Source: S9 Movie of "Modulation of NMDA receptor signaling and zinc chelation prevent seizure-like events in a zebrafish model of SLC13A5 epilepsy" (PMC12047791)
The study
The authors mutate both zebrafish copies (slc13a5a and slc13a5b, "5a" and "5b") of the citrate transporter gene SLC13A5, and test whether NMDA receptors and zinc are involved in the mutant phenotypes.

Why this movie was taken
It is part of a live calcium imaging set comparing treated and control mutants. It shows the midbrain of a 3 dpf 5a-/-;5b-/- double mutant larva injected at the one-cell stage with grin1a and grin1b morpholinos, to knock down an NMDA receptor subunit. Neurons express the calcium sensor H2B-GCaMP6s (elavl3 promoter; green, brighter when calcium rises). Larvae were immobilised with α-bungarotoxin and tricaine, embedded in agarose, and imaged in a single confocal plane (10X) at 9.6 frames per second for about 5 min. One panel; no clock or scale bar in the frames seen. The caption says "1,000 fps"; how the file's 360 frames map to real time is not stated. Companion movies show control and memantine-treated mutants.

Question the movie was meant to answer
What calcium activity, if any, do midbrain neurons show in a double mutant with grin1 knocked down?

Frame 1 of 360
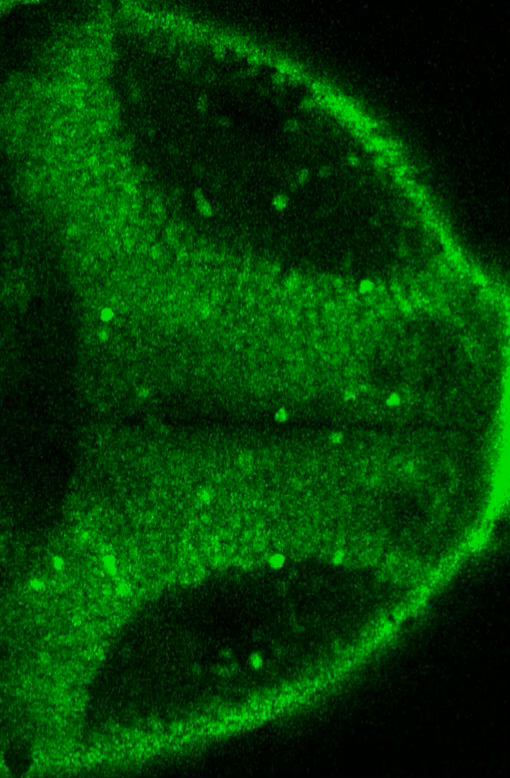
The larval midbrain is at a low, patchy calcium level, with no sign of a synchronous, tissue-wide discharge at this instant. Its two halves face each other across the dark midline. In each, densely packed neuronal nuclei, probably the periventricular layer of the optic tectum, border a dark lateral territory. That is probably neuropil, where axons and dendrites meet; it is dark because H2B confines GCaMP6s to nuclei, so silent synapses cannot be inferred there. The few nuclei inside it probably belong to scattered neuropil neurons.

Tectal neurons normally fire sparsely, and calcium entering during spiking spreads to the nucleus, so this sensor reports bursts slowly. SLC13A5 imports citrate, which chelates zinc, and zinc inhibits many NMDA receptors. One proposed route to seizures is that unimported citrate strips zinc away and relieves this brake. Knocking down grin1, the obligatory NMDA receptor subunit, tests whether excess excitation needs these receptors.

A handful of isolated nuclei outshine their dim neighbours. They may be active, but high sensor expression or unhealthy cells with raised calcium would look the same; only change over time can separate these. The bright outer rim may include skin or autofluorescence. Tricaine could itself dampen firing, so the control mutants matter.

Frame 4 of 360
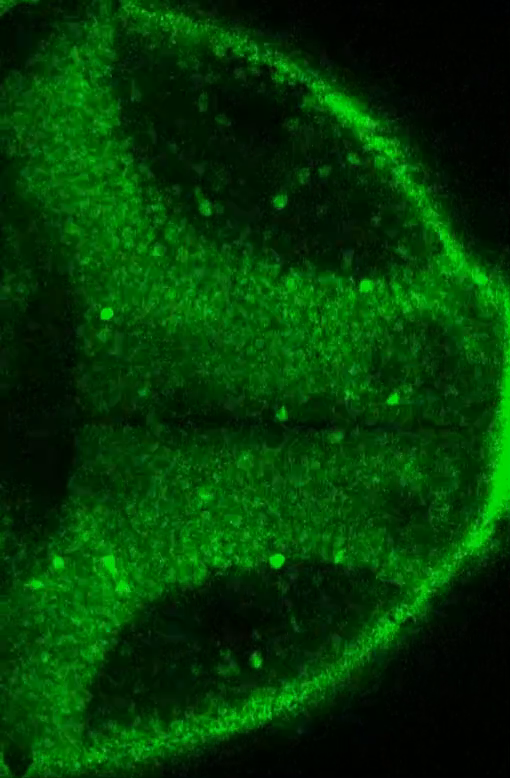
The midbrain stays at its low calcium baseline, with no burst in single neurons and no wave or synchronous rise across the two tectal halves. The brightest isolated nuclei, such as those along the neuropil borders, keep their brightness. That fits high sensor expression or sustained calcium, but does not exclude activity, because H2B-GCaMP6s signals typically take seconds to fall and this stretch may last only a fraction of a second to a few seconds.

A few weaker nuclei, including one beside the midline, look dimmer by the end. They could be clearing calcium after earlier firing, as pumps export it and the sensor releases it. However, the dense cell layer also loses fine texture as the video is compressed, so I would not count this as decay unless it continues or a nucleus brightens again.

So short a quiet stretch cannot show that grin1 knockdown suppresses firing: even a hyperexcitable brain is usually quiet between discharges.

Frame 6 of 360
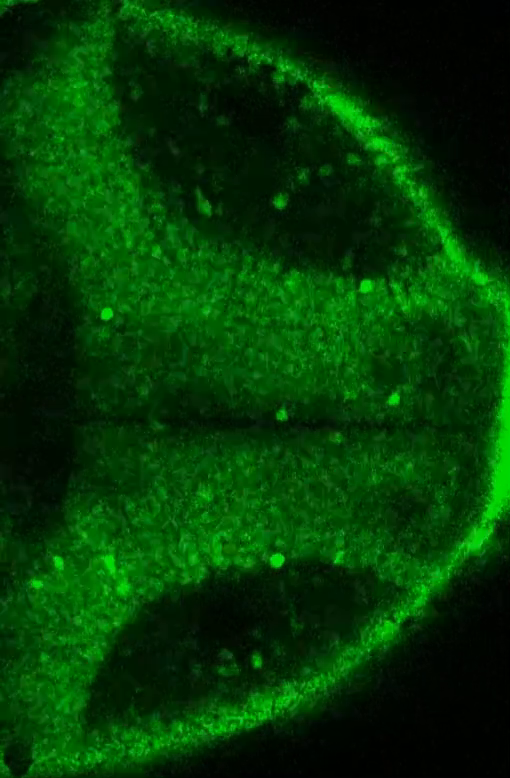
The midbrain neurons stay at their calcium baseline: no nucleus clearly brightens, and neither tectal half shows a local burst or spreading wave. The brightest isolated nuclei along the neuropil borders hold their signal. A few weaker nuclei beside the midline keep fading, by about 15% since the start and beyond the tissue's general dimming of about 4%. Calcium clearance after firing before the recording, perhaps a response to the scanning light coming on, would fit; bleaching, or the video settling from its noisy first frame, could also do it. The fine speckle in the dense cell layer rearranges from frame to frame with noise and compression, too fast and too disordered to be nuclear calcium.

A large synchronous discharge would probably still show here, since it would lift many nuclei together and their signal would then decay slowly. Single spikes or weak firing could pass unseen. The quiet therefore argues only against a strong, widespread discharge in this plane just now. It cannot separate an effect of grin1 knockdown from a normal pause or from tricaine.

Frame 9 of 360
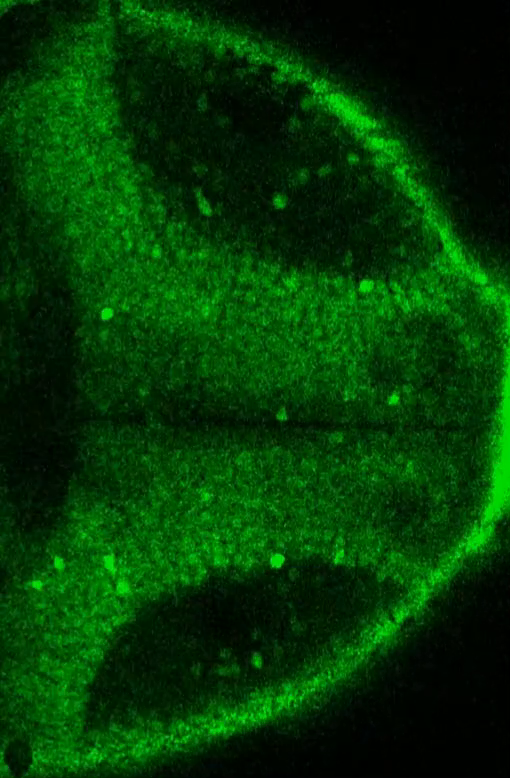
The midbrain neurons remain at their calcium baseline, with no burst in single nuclei and no local or bilateral rise in the tectum. The bright nuclei along the neuropil borders keep their signal. The weaker ones beside the midline are nearing the end of their early fade, roughly a fifth below their starting level. The cells also stay in place, so movement within the plane is not hiding a clear change.

What that fade means depends on timing. If the 360 frames span the full 5 minutes, about 7 seconds have passed since the start, a reasonable time for nuclear calcium left by an earlier burst to fall. If the frames run at 9.6 per second, less than a second has passed, which is fast for this sensor, so bleaching or video settling would be more likely. Nuclei that have not faded fit high sensor expression or sustained calcium, but the brightest may sit near the top of the display range, where changes are hard to see. Either way, this pause is too brief to credit to grin1 knockdown.

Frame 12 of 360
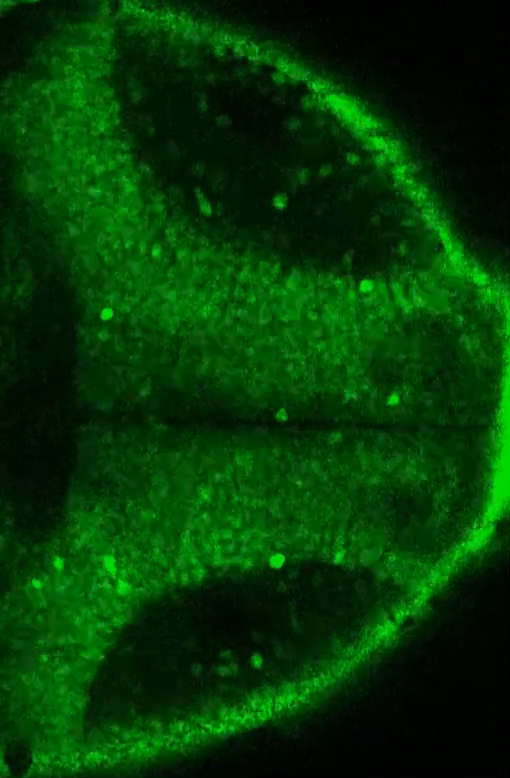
The midbrain neurons remain near their calcium baseline, and no activity spreads through either tectal half or across the midline. One nucleus in the dense cell band that wraps the end of one neuropil may be starting to brighten in the last frame, but a rise this small is still within the noise. The bright nuclei at the neuropil borders, the pair beside the midline and the small group inside the neuropil all keep their signal. The dense cell layer looks blotchier by the end, but the patches are compression smoothing that changes from frame to frame, so they should not be read as small groups of neurons firing together.

That distinction matters because tectal neurons in other zebrafish larvae do fire in compact local assemblies without a brain-wide discharge (PMC6021757). Such an event should lift the same neighbouring nuclei over successive frames, then fade slowly as calcium is cleared. No group does so here, though weak assembly firing could be lost in the noise. The continuing quiet is compatible with reduced excitation after grin1 knockdown, but still does not demonstrate it.

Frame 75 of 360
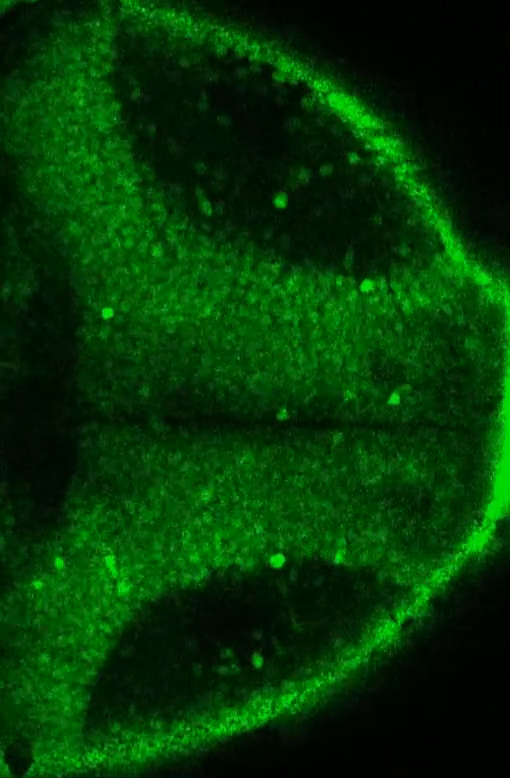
One midbrain neuron fires during this stretch, in the dense cell band that wraps the end of one neuropil. Its nucleus rises by nearly half to a peak near frame 17, loses half of that gain over about 10 frames, and is back at baseline by about frame 40. The rise and slower fall in one nucleus fit calcium entering during a burst and then being cleared. No neighbour joins it, and neither tectal half brightens as a whole.

The fall also helps with the clock. Ten frames is about 1 second at 9.6 frames per second, or about 8 seconds if the file spans 5 minutes. Nuclear GCaMP3 in cultured neurons already takes about 2 seconds to fall by half (PMC4244806), and GCaMP6s is generally slower, so the 5-minute reading is more likely, putting this frame about a minute in.

The brightest nuclei at the neuropil borders stay bright, but close to the top of the display range, so firing in them could go unseen. Inside one neuropil, a round nucleus slowly brightens while an elongated cell fades; such gradual change looks more like focal drift than firing. One isolated event neither shows nor excludes reduced excitation after grin1 knockdown without the control mutant's rate.

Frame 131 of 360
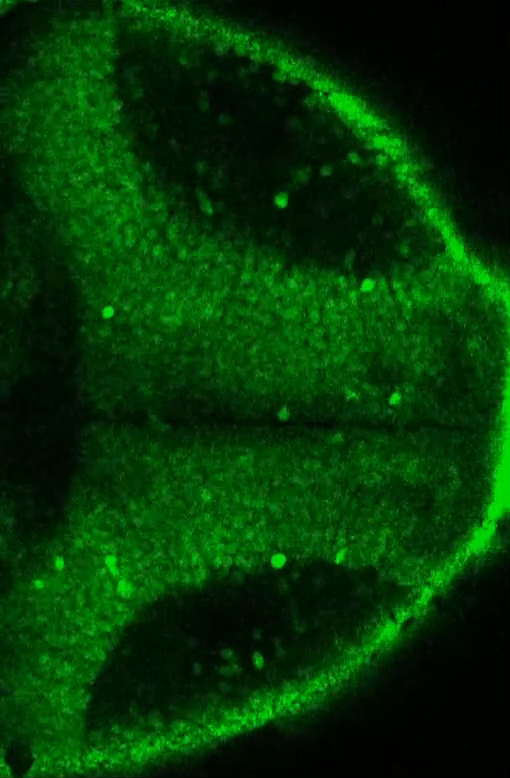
The midbrain stays almost entirely quiet, with one weak candidate event. A dim nucleus at the inner edge of the cell band, near the dark gap at one end of the midline, rises by nearly half around frame 98 and is back at baseline by about frame 120. Its rise and fall resemble a neuron clearing calcium after a burst, but it is small in absolute terms, so I am less sure of it. Neither tectal half shows a synchronous rise or the fading glow of a recent one. The overall level also matches the previous frame, so resting calcium is neither creeping up, as sustained overexcitation might cause, nor clearly falling.

The bright nuclei at the neuropil borders and beside the midline keep their brightness, after about 14 seconds at 9.6 frames per second or nearly two minutes on the likelier 5-minute reading. High expression or sustained calcium fits, although the brightest are too near the display limit to show extra firing. The round nucleus inside one neuropil keeps slowly brightening.

Losing grin1 need not silence the tectum, because AMPA receptors can still carry fast excitation. In other circuits, the slower NMDA current prolongs depolarisation and helps recruit neurons into shared bursts. The absence of shared bursts here fits that loss, but without the control mutant, it does not prove it.

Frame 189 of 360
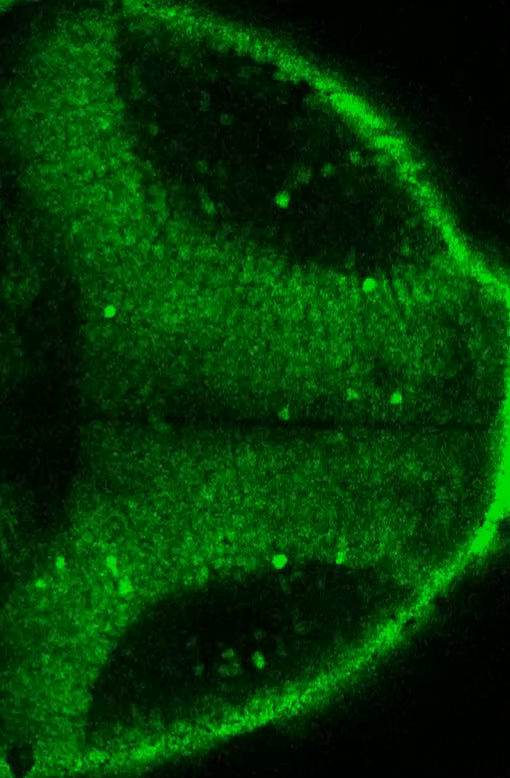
One midbrain neuron fires during this stretch, within the dense cell layer of one tectal half. Its nucleus brightens by about 40% over roughly 10 frames to a peak near frame 150, then fades to baseline by about frame 175, so it no longer stands out in the current frame. A quick rise and slower fall in one nucleus is what a burst should look like, as calcium enters and is then pumped out. No surrounding nuclei rise with it, and neither tectal half shows a synchronous rise. About 20 seconds have passed at 9.6 frames per second, or just over two and a half minutes on the likelier 5-minute reading.

The same few bright nuclei persist at the neuropil borders, inside the neuropil and beside the midline, and no new ones have joined them lastingly. If some are unhealthy cells with raised calcium, which morpholino injection can cause, that state is not visibly spreading. Most neurons therefore show no sign of calcium overload. Sparse, isolated firing fits reduced NMDA-driven recruitment, but ordinary tectal activity would look the same, and the movie cannot show how completely grin1 was knocked down.

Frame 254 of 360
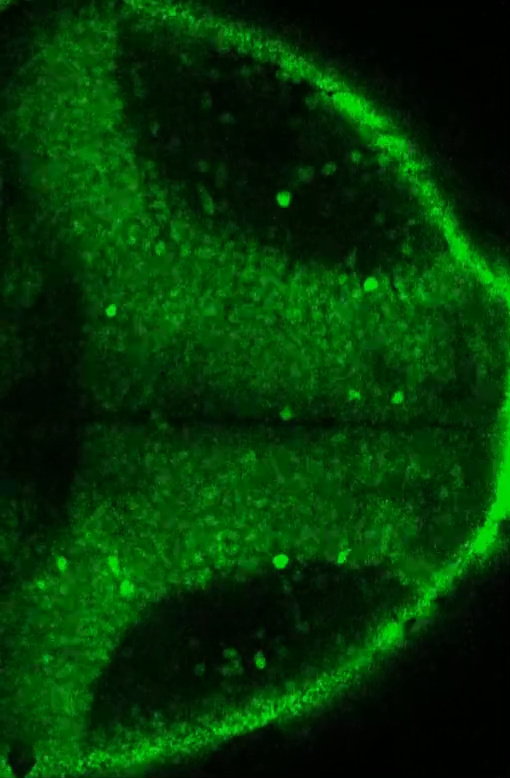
Three midbrain neurons fire in turn during this stretch. Two lie in the dense cell band that wraps the end of one neuropil: one starts near frame 200 and peaks at 217, the other starts near 222, peaks at 232 and is the stronger, rising by about two-thirds. The third, in the other tectal half near the opposite end of the midline, rises by more than half and peaks at 225. All are back near baseline by about frame 245, as calcium is cleared. Their starts are some 10 frames apart, about 8 to 10 seconds on the likelier 5-minute reading, and cells between them stay quiet. They therefore look like separate bursts rather than one assembly, though shared drive cannot be excluded. Neither tectal half rises as a whole.

The larva's stillness says nothing about seizures, because α-bungarotoxin blocks transmission to muscle even if the brain discharges. The morpholinos act from the one-cell stage, so any quieting could reflect altered circuit development as well as missing NMDA current at 3 dpf. Memantine blocks open NMDA channels, so if given late, similar sparseness in that companion movie would favour a direct effect. The firing shows that neither tricaine nor the knockdown silences the tectum completely.

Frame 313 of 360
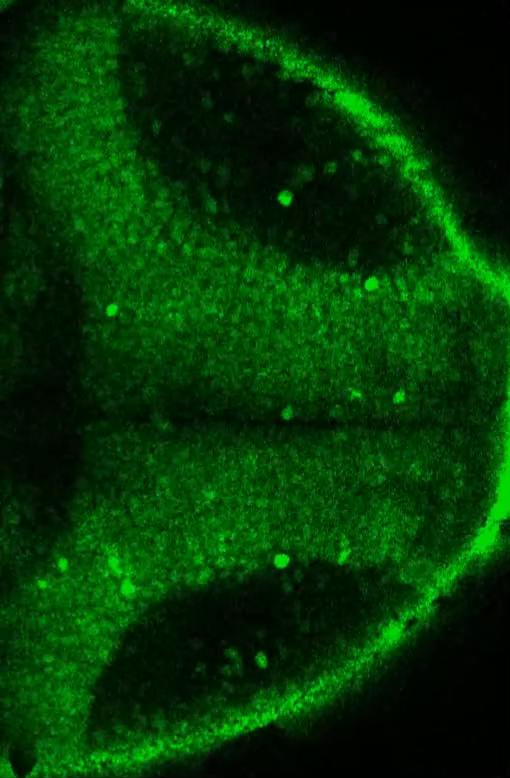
Two midbrain neurons fire during this stretch. The first, a dim nucleus at the edge of the dark gap at one end of the midline, nearly doubles its signal around frame 286 and has faded by about 302. The second, beside the midline, is clearer: barely above its surroundings before, its nucleus brightens over about 5 frames to more than double by frame 310, between two persistently bright neighbours. It remains visible, though fainter in the noisier current frame. The rise takes about half a second at 9.6 frames per second, or about 4 seconds on the likelier 5-minute reading; either could fit calcium from a short burst reaching the nucleus. A sudden appearance in one nucleus, while its neighbours hold position and brightness, does not look like focal drift.

No neighbouring nuclei visibly join either cell, nothing spreads across the midline, and both tectal halves stay at baseline. The midbrain is therefore still not silenced by tricaine or grin1 knockdown; AMPA receptors or intrinsic excitability could drive such firing. Isolated events without recruitment fit weakened NMDA-driven spread, but ordinary sparse activity would look the same. The brightest long-standing nuclei remain near the display limit, so their steadiness says little about firing.

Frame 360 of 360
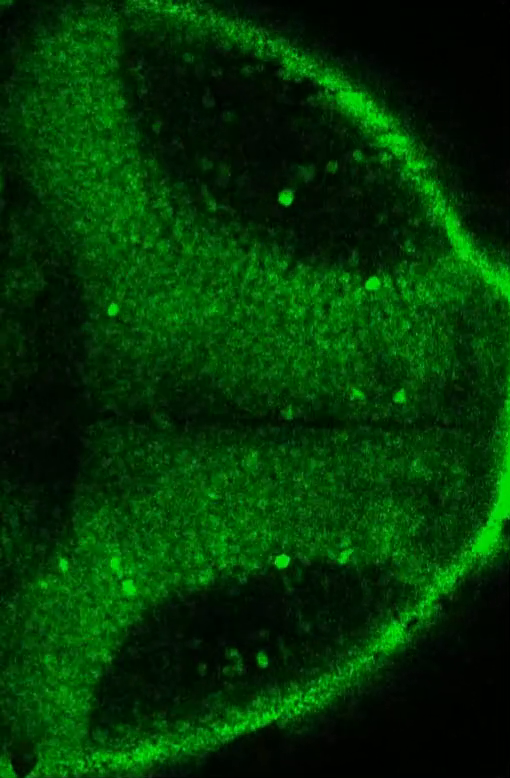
The midline neuron that fired near frame 310 clears its calcium in this final stretch: half its gain is gone by about frame 324, and its nucleus has sunk back into its surroundings by 331. That return to baseline supports a genuine burst over sustained calcium or focal drift. A nearby nucleus on the same side of the midline, close to its bright neighbour, stays bright, but it has been brightening gradually over most of the movie and is better explained by drift.

Three more neurons in the other tectal half probably fire before the end, each more weakly. Two near one end of the midline rise by somewhat less than half around frames 326 and 335, and a third in the dense cell layer, well away from them, by about a quarter near frame 344. The first two overlap in time and lie fairly close together, so a small shared event is possible, but other nuclei around them stay quiet.

The midbrain ends with no synchronous discharge or spreading wave in either tectal half. This grin1-knockdown double mutant therefore shows sparse single-neuron events rather than a network discharge. That fits NMDA receptors being needed for hyperexcitability, but one larva under tricaine, in one plane, cannot establish it without the control mutant.

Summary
Calcium entering firing neurons reaches the nucleus and brightens H2B-GCaMP6s slowly, so this system reports bursts better than single spikes. NMDA receptors, which need the grin1 subunit, normally prolong excitation and help recruit neurons into shared bursts. The proposed chain in mutants is that unimported citrate chelates zinc, lifting its brake on these receptors (PMC6155422).

The midbrain stays near a low baseline, but it is not silent. About eleven single nuclei rise and fall once each, peaking near frames 17, 98, 150, 217, 225, 232, 286, 310, 326, 335 and 344; those at 98, 326, 335 and 344 are weaker. They brighten by about a quarter to just over double, stay above half-height for 10 to 23 frames, and return to or near baseline. The events lie in both tectal halves, mostly with quiet neighbours. No synchronous discharge or wave appears in any frame.

The falls help with timing. They take 5 to 14 frames to halve: 0.5 to 1.5 seconds at 9.6 frames per second, or 4 to 12 seconds if the file spans 5 minutes. Nuclear GCaMP3 takes about 2 seconds in cultured neurons (PMC4244806) and GCaMP6s is generally slower, so 5 minutes is more likely. The recording would contain 2,880 frames, exactly eight times 360.

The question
The movie answers this largely for one larva: midbrain neurons show sparse, brief, mostly isolated events and no network-wide discharge. The companion movies allow a rough comparison. By one count of the clearer events, this larva shows 10, the vehicle-treated or control-morpholino mutant 15, the memantine-treated mutant 8 and wild type 6; the untreated mutant shows roughly 20 to 25, with more focal drift. The order fits reduced activity when NMDA receptors are lost or blocked. But each is one larva, and brightness and visible tissue differ: for its smaller visible area, wild type is about as active as this larva. Tricaine is a less likely cause of the quiet, since in 4 dpf larvae it did not significantly reduce tectal activity (PMC11458748). Weak firing could be hidden by noise and compression. More larvae are needed.

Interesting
1. A few nuclei stay bright among dim neighbours, notably along the neuropil borders. They may express more sensor, hold high calcium or be dying, perhaps from morpholino toxicity. The brightest reach the top of the display range, so their steadiness cannot exclude firing. A less bright exposure, a calcium-insensitive nuclear marker, a cell-death stain and mismatch morpholinos would separate these.

2. Inside one neuropil, an elongated cell loses about a third of its signal through the movie while a round nucleus nearby gains about a third. Opposite activity changes are possible, but the smooth trends make focal drift likelier, unlike the brief rise and fall of the firing neurons. Fast volumetric imaging with a reference marker would decide.

3. Nuclei in one tectal half move slightly away from those in the other, while all shift the same way along the midline. The halves separate by less than half a nucleus. This could be slow tissue swelling, perhaps from altered fluid balance, or just tilt or settling agarose. I have low confidence in swelling. Tracking nuclei in three dimensions, in mutants and wild types with fixed landmarks, would test it.

